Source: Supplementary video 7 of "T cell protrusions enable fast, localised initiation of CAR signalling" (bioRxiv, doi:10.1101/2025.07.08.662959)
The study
The authors film live Jurkat T cells (human T cell line) meeting HER2-positive SK-BR-3 breast cancer cells. The T cells carry a chimeric antigen receptor (CAR) against HER2. Signalling proteins are Halo-tagged at their own genes, and their distribution is compared between actin-rich protrusions of the T cell surface and the main body membrane.

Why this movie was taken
It follows the kinase Lck, a positive regulator of CAR activation. The Jurkat cell expresses HER2-CAR-GFP and endogenous Lck-Halo (dye CA-JFX650); the SK-BR-3 cell is stained with CellMask Orange. Magenta appears to be the SK-BR-3 cell; the T cell channels are cyan and yellow, but which is Lck and which is CAR is not stated. Single-panel live confocal time-lapse at 37 °C; the related analysis used 4 s per frame. The printed clock reads 00:00 in both first and last frames, so it cannot be used for timing. Scale bar probably 5 µm (not stated for the video).

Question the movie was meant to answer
Does the distribution of Lck or of the CAR on the T cell membrane change around contact with the target cell, and if so, where?

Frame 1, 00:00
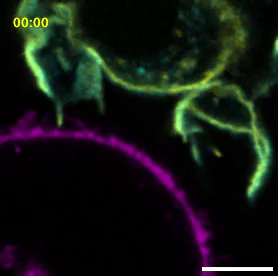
The Jurkat T cell is searching the surface of its target with actin-rich protrusions before any broad contact has formed. Its CAR binds HER2 on the SK-BR-3 cell through an extracellular domain. From other work, Lck, held on the inner membrane leaflet by lipid anchors, phosphorylates the CAR's intracellular signalling motifs, which then recruit ZAP-70 and pass the signal on. Activation therefore depends on where receptor and kinase meet, and the movie asks whether contact redistributes either one between protrusions and main body membrane.

At this moment the cell body is still separated from the target by a gap of several micrometres, if the scale bar is 5 µm. The T cell has extended sheet-like folds and thin processes into that gap; one slender tip reaches almost to the SK-BR-3 membrane, which bears short projections of its own, but binding cannot be confirmed. Lck and CAR signals overlap along both body membrane and protrusions, so the kinase is probably already near the receptor before engagement. Several protrusions look brighter, though folded or edge-on membrane could cause this without true enrichment. Puncta inside the T cell are probably vesicular pools of either protein. No obvious accumulation marks the near-contact tip, giving a baseline for later frames.

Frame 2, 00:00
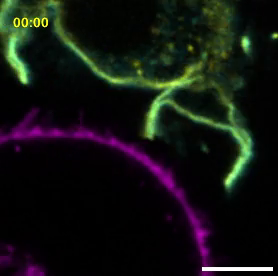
The T cell is still probing rather than adhering: its body and protrusions move together sideways along the stationary SK-BR-3 cell by roughly 1.5-2 µm, if the scale bar is 5 µm. The motion brings the two protrusions on its other flank closer to the target, but neither touches it. The slender tip that had nearly reached the target is gone from this plane, and only a blunt process remains there, well short of the target. It has retracted or swung out of focus, so it had probably made no lasting CAR-HER2 bond. Actin turnover likely drives this remodelling, though drift of a loosely attached cell could explain the shift.

The two T cell channels can probably be named. In a companion ZAP-70 movie, one channel fills the cytoplasm as ZAP-70 should and the other stays on the membrane as the CAR should; if this movie uses the same key, Lck takes ZAP-70's place. On that reading the free protrusions lean toward Lck: CAR signal is about the same there as on body membrane, while Lck signal is roughly 25-50% stronger, in both frames. This could be real enrichment before contact, but folded membrane seen through the thicker optical section of the far-red Lck dye could mimic it.

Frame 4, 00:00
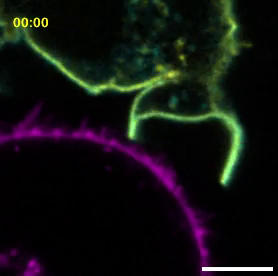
The T cell carries on probing without adhering: its body slides a further 1-1.5 µm or so along the target in the same direction, if the scale bar is 5 µm. The nearer protrusion roughly halves its gap to the SK-BR-3 membrane, to just under 1 µm, with no visible contact. The surface between the two flanking protrusions advances along the nearer one, so a cytoplasmic lobe containing puncta broadens and the free part of that protrusion shortens. Actin polymerization and cortical flow probably drive this, though cell rotation could contribute. The farther protrusion straightens as its base shifts while its tip hardly moves. The blunt process on the other flank has left the field or focal plane.

Both protrusions keep their strong signal and a different Lck-to-CAR balance from much of the body membrane. The farther one does so without any visible contact, which supports pre-existing enrichment. Neither protein gathers visibly at the approaching tip.

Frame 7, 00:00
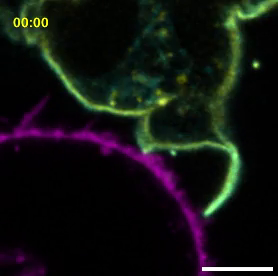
The T cell has now turned from sliding along its target to moving toward it, and its nearer protrusion appears to make first contact. The body and the lobe between the protrusions advance roughly 1.5-2 µm, if the scale bar is 5 µm. The nearer tip closes its gap until its signal meets the SK-BR-3 membrane, although CAR-HER2 binding cannot be resolved. The lobe's front catches up with this tip, absorbing most of its free length, and a sheet-like fold remains along the flank. The farther protrusion keeps a similar length while its tip travels about 2.5 µm and bends to within about 1 µm of the target. Cell movement therefore accounts for much of its approach, probably aided by actin-driven bending.

The farther protrusion and the fold keep a different Lck-to-CAR balance from the lobe and body membrane beside them, again pointing to a pre-existing difference. Neither protein visibly gathers or clears at the apparent contact, so any signalling there would probably begin with molecules already present.

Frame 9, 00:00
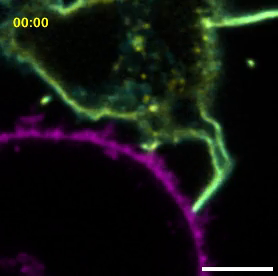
The T cell now appears to touch its target at a second site: the tip of the farther protrusion closes its remaining gap, roughly 1 µm, and meets the SK-BR-3 membrane. It then stays nearly still while the T cell flank behind it shifts about 1.5 µm back along the target. A tip holding its place against that movement suggests adhesion, plausibly through CAR-HER2 bonds, though the bonds cannot be seen.

At the first, nearer contact the CAR begins to gather. The small ruffle left there gains a spot in which the CAR signal is about half again as strong as two frames earlier, roughly 8 s at the probable 4 s per frame, while Lck does not rise. Folding would brighten both proteins, so HER2 trapping of the CAR is the likelier cause. The new, farther tip shows no such spot yet and keeps the Lck-leaning balance of its shaft.

Cytoplasm meanwhile enters the farther protrusion's base, parting its walls into a narrow wedge and shortening the thin free part from about 5 to 3 µm. Actin remodelling or tension from the shifting body could do this. The parted walls look dimmer than the closed segment, so two closely apposed membranes explain part of its brightness.

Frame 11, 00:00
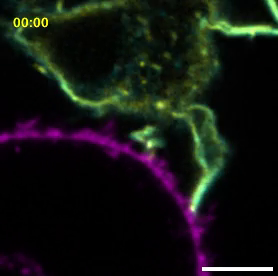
The T cell body now pulls back from its target while both contacts stay in place, so thin protrusions rather than the body are holding the two cells together. The cytoplasmic lobe behind the nearer contact withdraws by about 2 µm, if the scale bar is 5 µm, most of it early in the interval. The ruffle it leaves at the SK-BR-3 membrane looks detached but probably still connects to the body outside this plane. The farther tip barely moves while its base widens from a wedge into a broad sac behind a narrower neck. This strengthens the case for adhesion, plausibly through CAR-HER2 bonds. Cortical contraction or membrane tension may drive the withdrawal.

The CAR-rich spot persists where the ruffle meets the target, and by the end of the interval the farther tip turns CAR-rich too, two or three frames after it touched. Lck does not rise at either site, so both footholds follow the same order: touch, then CAR gathering. CellMask overlap cannot produce this, because it would not favour the CAR over Lck. The ruffle's arms and the thin segment keep the protrusions' Lck-leaning balance, as does a protrusion pointing away from the target, so contact is not needed to create that balance.

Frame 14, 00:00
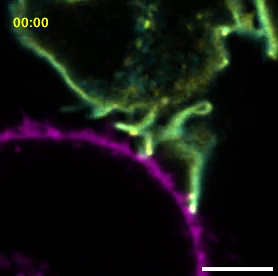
The T cell keeps both footholds while remodelling the membrane behind them from a cytoplasm-filled sac into folds and thin sheets. The farther tip holds its place on the SK-BR-3 membrane as the sac's outer wall fades from this plane. Its inner wall thickens and curls into a looped fold, and the thin segment lengthens from about 3 to 4 µm. Cytoplasm draining back, cortical tension and actin remodelling could all contribute, as could the sac rotating out of focus. The ruffle grows into a branched sheet whose arm now reaches the body in this plane, supporting the earlier guess that it never detached.

The target takes part as well: a short SK-BR-3 projection rises beside the farther tip and meets the protrusion's side. A second CAR spot appears exactly there, so the farther foothold now carries two. The spot on the nearer foothold lengthens along a stalk standing on the target. Lck stays at the level of neighbouring membrane in these spots, which fits trapping of the CAR by HER2 better than folding. Similar CAR-rich spots form at the ruffle's bend and at a body corner with no target membrane visible in this plane, so contact may not be the only route.

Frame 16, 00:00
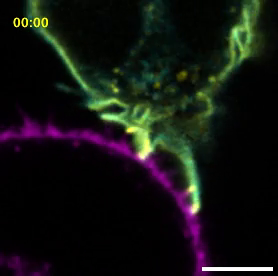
The T cell consolidates both footholds as its CAR, but not its Lck, becomes strongly enriched at them. Late in the interval the stalk of the nearer contact thickens from a thin process into a broad, bright column on the SK-BR-3 membrane. The farther protrusion holds its tip while its upper spot moves about 0.5 µm away from the tip. That spot sits on the end of the SK-BR-3 projection, which lengthens with it, so a target protrusion is carrying or pushing the contact along the T cell's side. HER2 on that projection could trap the CAR there.

The shaft between the two spots keeps its Lck-leaning balance. Lck in the spots and column is no brighter than in the shaft, so the kinase is present but does not follow the CAR. CellMask overlap and stacked membrane cannot explain a rise in the CAR alone. A similar spot on the ruffle has no clear contact in this plane.

Behind the contacts, the looped fold opens into a cytoplasmic lobe continuous with the body, and the outward-pointing protrusion folds against the flank, probably through cortical remodelling or rotation.

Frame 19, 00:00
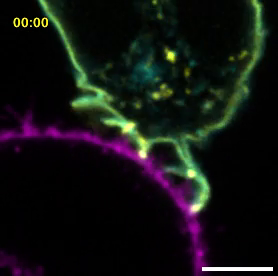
The T cell still holds on through narrow protrusions while the body between them stays clear of the target. The nearer contact resolves from a broad column into a narrow stalk with its foot in place. The farther tip also holds, but its shaft bows outward and a thin side process grows, or moves into focus, toward the SK-BR-3 surface. The body's hazy edge becomes sharp and smooth, probably by rotation or cortical remodelling, while the flank folds reach about 1 µm further outward.

The foot and tip stay CAR-rich as the membrane around them changes shape, which supports real clustering. The farther protrusion's upper spot travels steadily another 1 µm or so from the tip. It leaves the main SK-BR-3 membrane, but rides at the end of the target projection for most of the way, and a faint web of target membrane still lies beneath it at the end. A target protrusion can thus keep a CAR cluster well away from the target's body. The stalk's upper spot has no clear contact in this plane. Internal puncta rich in the CAR look brighter, and a diffuse Lck-rich patch appears among them, but both may simply have entered focus.

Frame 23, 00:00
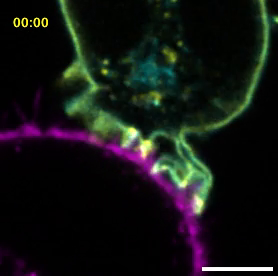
The T cell is multiplying its footholds rather than flattening its body onto the target. The side process of the farther protrusion extends under 1 µm to the SK-BR-3 membrane, then broadens into a looped fold with two arms. The travelling CAR spot stretches into a streak and comes down as the tip of the second arm, so an existing cluster is carried to a new landing site. The upper spot of the nearer stalk extends downward late in the interval until it appears to meet the target, with CellMask signal now visible in it. Flank folds spread into hazy sheets that also reach the target, probably by actin-driven extension, though rotation may bring them into view. The original foot and far tip hold while the trailing flank draws inward about 1.5 µm.

The foot, far tip and stalk spot stay CAR-rich, with Lck no higher than in nearby membrane. The first arm touches with little CAR excess at its tip and the rest of the fold keeps the Lck-leaning balance, so here a protrusion arrives before any cluster, whereas the second arm arrives with one. The internal Lck-rich patch roughly doubles in area but stays about 4 µm from the target; focus could explain its growth.

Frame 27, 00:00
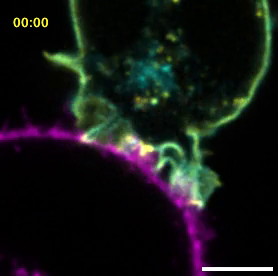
The T cell adds another foothold beside the established ones, and a CAR-rich spot develops as it touches. A thin process with the Lck-leaning balance of a protrusion emerges from the hazy flank and reaches the SK-BR-3 membrane. Its tip then brightens in the CAR channel while the shaft behind does not. This supports protrusion first, CAR accumulation second, as HER2 trapping would produce. The case is not clean, because faint mixed signal already lay on the target there.

The older foot and stalk spots persist, and the far tip's spot flattens into a short CAR-rich band along the target, as a spreading contact would. Behind it, the two-walled neck gives way to a single strand and a broad Lck-leaning sheet, by remodelling or rotation. SK-BR-3 membrane thickens beneath the footholds and rises into this sheet, so the two cells' protrusions begin to interleave. The flank folds resolve into a rounded lobe nearing the target, while the outward protrusion lengthens by about 1 µm without a comparable spot, so protrusion growth alone does not create one.

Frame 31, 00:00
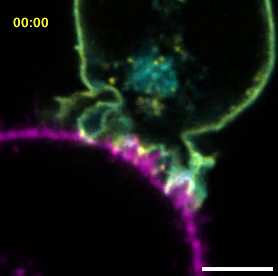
The T cell converts its newest foothold from a thin process into a cytoplasm-filled foot, giving it a broader hold without flattening the whole body. The outer edge stays fixed on the SK-BR-3 membrane while the walls steadily part, and the contact spreads from roughly 1 to 1.5 µm, if the scale bar is 5 µm. Cytoplasmic pressure and actin growth probably drive this. The CAR excess persists there, strongest at the outer edge, whereas the free walls lean toward Lck.

The neighbouring looped fold collapses toward the target, leaving small CAR-rich spots. Some of these lie within the thickened SK-BR-3 fringe, beneath the visible T cell membrane, and carry very little Lck. They could be tips of T cell processes caught end-on among target projections, or fragments left behind; one plane cannot tell. The older foot's spot shrinks, and the far band gives way to bright arcs cupping SK-BR-3 membrane, so contacts are still turning over or changing focus.

The rounded flank lobe I described was more likely a recess beneath the body; its sheet swings outward without landing. The outward protrusion dwindles to a nub, by retraction or focus change.

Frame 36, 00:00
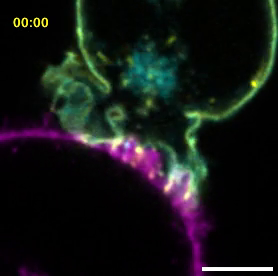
The T cell is merging separate footholds into a broader contact. The new foot keeps its outer edge nearly fixed while its contact extends along the SK-BR-3 membrane toward its neighbour, from about 1.5 to 3 µm if the scale bar is 5 µm. The recess between them narrows into a finger, then a stalk topped by a small ring, probably membrane around trapped outside space, though a ring in one plane could be a tube. Adhesion zippering along the target, with actin growth, would explain this, and rotation could contribute. Body cytoplasm now opens widely onto the feet, so my emphasis on narrow holds no longer fits. On the other side, the neck above the far contact rises about 1 µm away from the target, so the body is not simply sinking onto it.

The strongest CAR-rich spots mark the ends of the new band, with a weaker signal between them, so CAR accumulation is patchy rather than uniform. The older arcs persist, and so do several CAR-rich, Lck-poor puncta within the SK-BR-3 fringe. The flank sheet swells and lifts outward without comparable accumulation, while the outward nub extends into a thin process, then disappears. The internal Lck pool does not visibly approach the contact.

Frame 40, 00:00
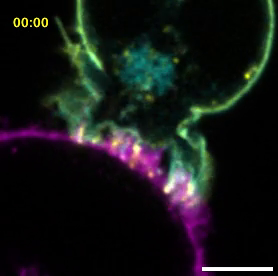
The T cell keeps its broad hold but turns the smooth new contact into a folded one, so last note's zippering did not leave a continuous flat seal. The outer edge stays anchored while the T cell membrane beside it lifts into arches, some over empty space and some over SK-BR-3 projections. Local release, actin-driven ruffling or target projections pushing in could explain this. The CAR excess stays in discrete spots, and the outer-edge spot becomes an upright streak, in which Lck does not rise to match. The far contact's two spots also persist, and CAR-rich, nearly Lck-free puncta hold their places within the SK-BR-3 fringe below the arches.

The recess's stalk fades first, then its ring shrinks to fragments, by collapse, pinching off or leaving focus.

On the flank, the sheet sprouts thin spikes, probably actin-driven, then narrows as body cytoplasm opens toward it; one process remains, about 2-3 µm long. Some free spikes lean toward the CAR, so contact is not its only cause. The internal Lck pool stays back from the contact.

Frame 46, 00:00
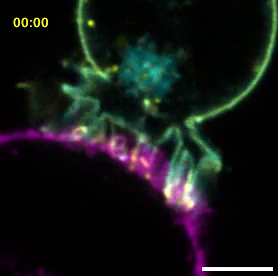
The T cell holds its body almost still over the target while it refolds the membrane around its base. The neck above the far contact drops by about 0.5 µm, if the scale bar is 5 µm, but the body wall beyond it and the internal Lck pool hardly move, so this is local reshaping rather than the whole cell settling. On the other flank, the membrane above the outer foot closes into a continuous line, then buckles step by step into stacked zigzag folds. Contraction or pulling from the feet could cause the buckling; rotation could add to the pleats.

The feet stay on the SK-BR-3 membrane, but the membrane between them lifts further: one arch opens into a broad tent and another rises into a narrow peak. The contact thus remains a set of interdigitated footholds. CAR-rich spots persist at the feet, and CAR-rich, Lck-poor puncta and streaks remain among the target projections. The outer-edge streak curls into a small ring, so membrane shape contributes to its appearance.

The outward process leans away and fades, while the opposite flank's sheet rounds into a knob without comparable accumulation. A mixed-label punctum brightens between the internal pool and the contact, possibly vesicle traffic or focus; the pool itself barely moves.

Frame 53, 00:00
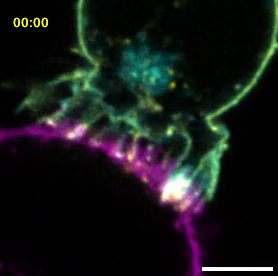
The T cell is compacting its strongest foothold while widening its base over the target. At the far contact, the narrow membrane peak sinks and its two feet merge stepwise into one intensely bright mass on the SK-BR-3 membrane. Adhesion zippering with local protein accumulation could explain this. The centre is too bright to compare the two proteins, but its edge against the target is CAR-rich while the part facing the T cell leans toward Lck. Both proteins rise overall, as stacked membrane would cause, so the CAR is concentrated on the target side of a folded foothold.

Beside it, the knob I described gives way to a two-walled sheet that drops to or near the target, while the neck above shifts outward by over 1 µm, if the scale bar is 5 µm. On the opposite flank, the pleats unfold into sheets, and a foot with a small CAR-rich spot lands about 2 µm beyond the earlier outer edge. Actin-driven spreading probably underlies both, though rotation could help.

The tent's roof gains a spot bright in both proteins without visible target contact, probably at a membrane junction or vesicle. The mixed punctum disperses into a hazy patch without visibly reaching the contact.

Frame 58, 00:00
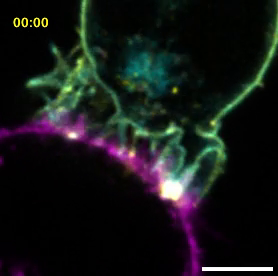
The T cell is concentrating its hold on a few footholds while giving up ground at its edge. The strongest contact loses its elongated upper part and becomes a rounder mass a little over 1 µm across at its core, if the scale bar is 5 µm, and a neighbouring foot shrinks to a compact bright spot on the target. Clustering and adhesion could do this. The mass keeps a CAR-rich edge against the target and a more Lck-leaning side toward the T cell; its centre is saturated, so a further rise there cannot be judged. CAR-rich, Lck-poor puncta in the SK-BR-3 fringe become fewer, by loss, merging or focus change.

The newly landed outer foot does not consolidate: its CAR-rich spot lifts almost 1 µm and weakens, while hazy SK-BR-3 signal appears beneath it. The T cell may be pulling on bound target membrane, or a target projection entered focus.

Above it, the lower body wall becomes smooth and lies further inward, and the flank sheet gathers into spikes, probably through cortical contraction, actin remodelling and rotation. A ridge there becomes CAR-rich without visibly touching the target, again showing that contact is not the only setting for this balance. The internal Lck pool stays back.

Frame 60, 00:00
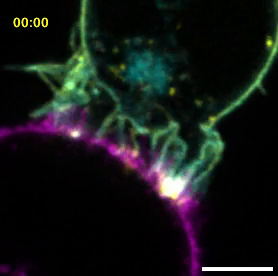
The T cell keeps its main footholds and resumes probing around them. Early in the interval a short stub beside the central feet lengthens by about 1 µm, if the scale bar is 5 µm, and reaches the SK-BR-3 membrane. It keeps the Lck-leaning balance of a protrusion with no bright CAR spot at its tip, so touching alone does not produce immediate accumulation.

On the flank, the outward spike extends almost 2 µm, mostly late, while a blunt process emerges just above the target. Actin polymerization probably drives both, though rotation could bring them into the plane. My earlier picture of this edge giving up ground was therefore temporary at most.

The intense far mass persists with its CAR-rich edge against the target, as does the neighbouring compact spot, whereas the outermost loop narrows and its wall no longer visibly reaches the target, by retraction or focus change. CAR-rich puncta appear around the internal Lck pool and near the body membrane away from the contact, so this vesicle traffic, if real, is not clearly directed toward the target.

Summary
The HER2-CAR T cell finds its target with actin-rich protrusions and builds its contact from many small footholds. The printed clock stays at 00:00; companion movies run at 4 s per frame, so the 60 frames probably span about 4 minutes. At first the T cell slides along the SK-BR-3 cell without adhering, with CAR and Lck overlapping on body membrane and protrusions. Two protrusion tips then reach the target and hold while the body pulls back, suggesting adhesion, plausibly through CAR-HER2 bonds. A CAR-rich spot appears at each within two or three frames of touching, roughly 10 s.

In the middle of the movie, further protrusions land, several develop CAR spots, and cytoplasm fills one into a broader foot. The SK-BR-3 cell sends projections of its own between them. Later the feet partly merge, but the contact folds into arches and interdigitates with target membrane rather than sealing flat. By the end, one foothold has compacted into an intense mass while the flank keeps probing. From other work, Lck phosphorylates activation motifs on antigen receptors, and doubly phosphorylated motifs recruit ZAP-70 [PMC11109380]. The movie shows redistribution of labelled protein, but does not report signalling.

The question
Yes for one protein: the CAR gathers at contacts, and Lck shows no matching change. The channels are named from companion movies with the same key, where ZAP-70 fills the cytoplasm in one channel and the CAR stays on the membrane in the other. Before contact both proteins coat body and protrusions; Lck signal is somewhat stronger relative to the CAR on free protrusions, though optics may add to that. After contact, CAR signal at the first foothold rises from about 100 to 150-190 display units, while Lck there stays near 60-100, the level of neighbouring membrane. The same holds at later feet, and CellMask overlap does not affect this comparison. In the final mass the edge against the target is CAR-rich; its saturated centre cannot be read. HER2 trapping is the likely cause, but no bond is seen. Because Lck is already present where the CAR clusters, signalling would not need it to be recruited, though its activity is not shown.

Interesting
1. Target projections help build the contact. Early on, one CAR spot sits on the end of an SK-BR-3 projection, is carried along the T cell protrusion, and later lands as a new foothold. SK-BR-3 membrane then thickens between the feet, its total signal rising by about 40%. The T cell may pull on bound membrane, or target projections may grow. I am fairly sure of the interdigitation, but not of its cause. Target-cell actin inhibition, HER2-negative targets and volumetric imaging would help.

2. CAR puncta lie within the target's fringe with little Lck. From the middle of the movie, several hold their places beneath the visible T cell membrane for many frames. They may be T cell tips caught among target projections. They may also be shed fragments: in other work, T cell microvilli break off onto partner cells as receptor-bearing particles [PMC6682677]. Confidence in the spots is good, in their nature low. Volumetric imaging with a T cell membrane dye, and following the spots after the cells separate, would test this.

3. An internal Lck pool becomes compact. It is dispersed early, grows to roughly 10 µm² in this plane, and stays about 4-5.5 µm from the target. In other work a second pool of Lck sits on recycling endosomes that polarize to the synapse [PMC4753310]; here it may do so later, or simply have entered focus. Confidence is low. Centrosome, Golgi and Rab11 markers in three dimensions would test it.

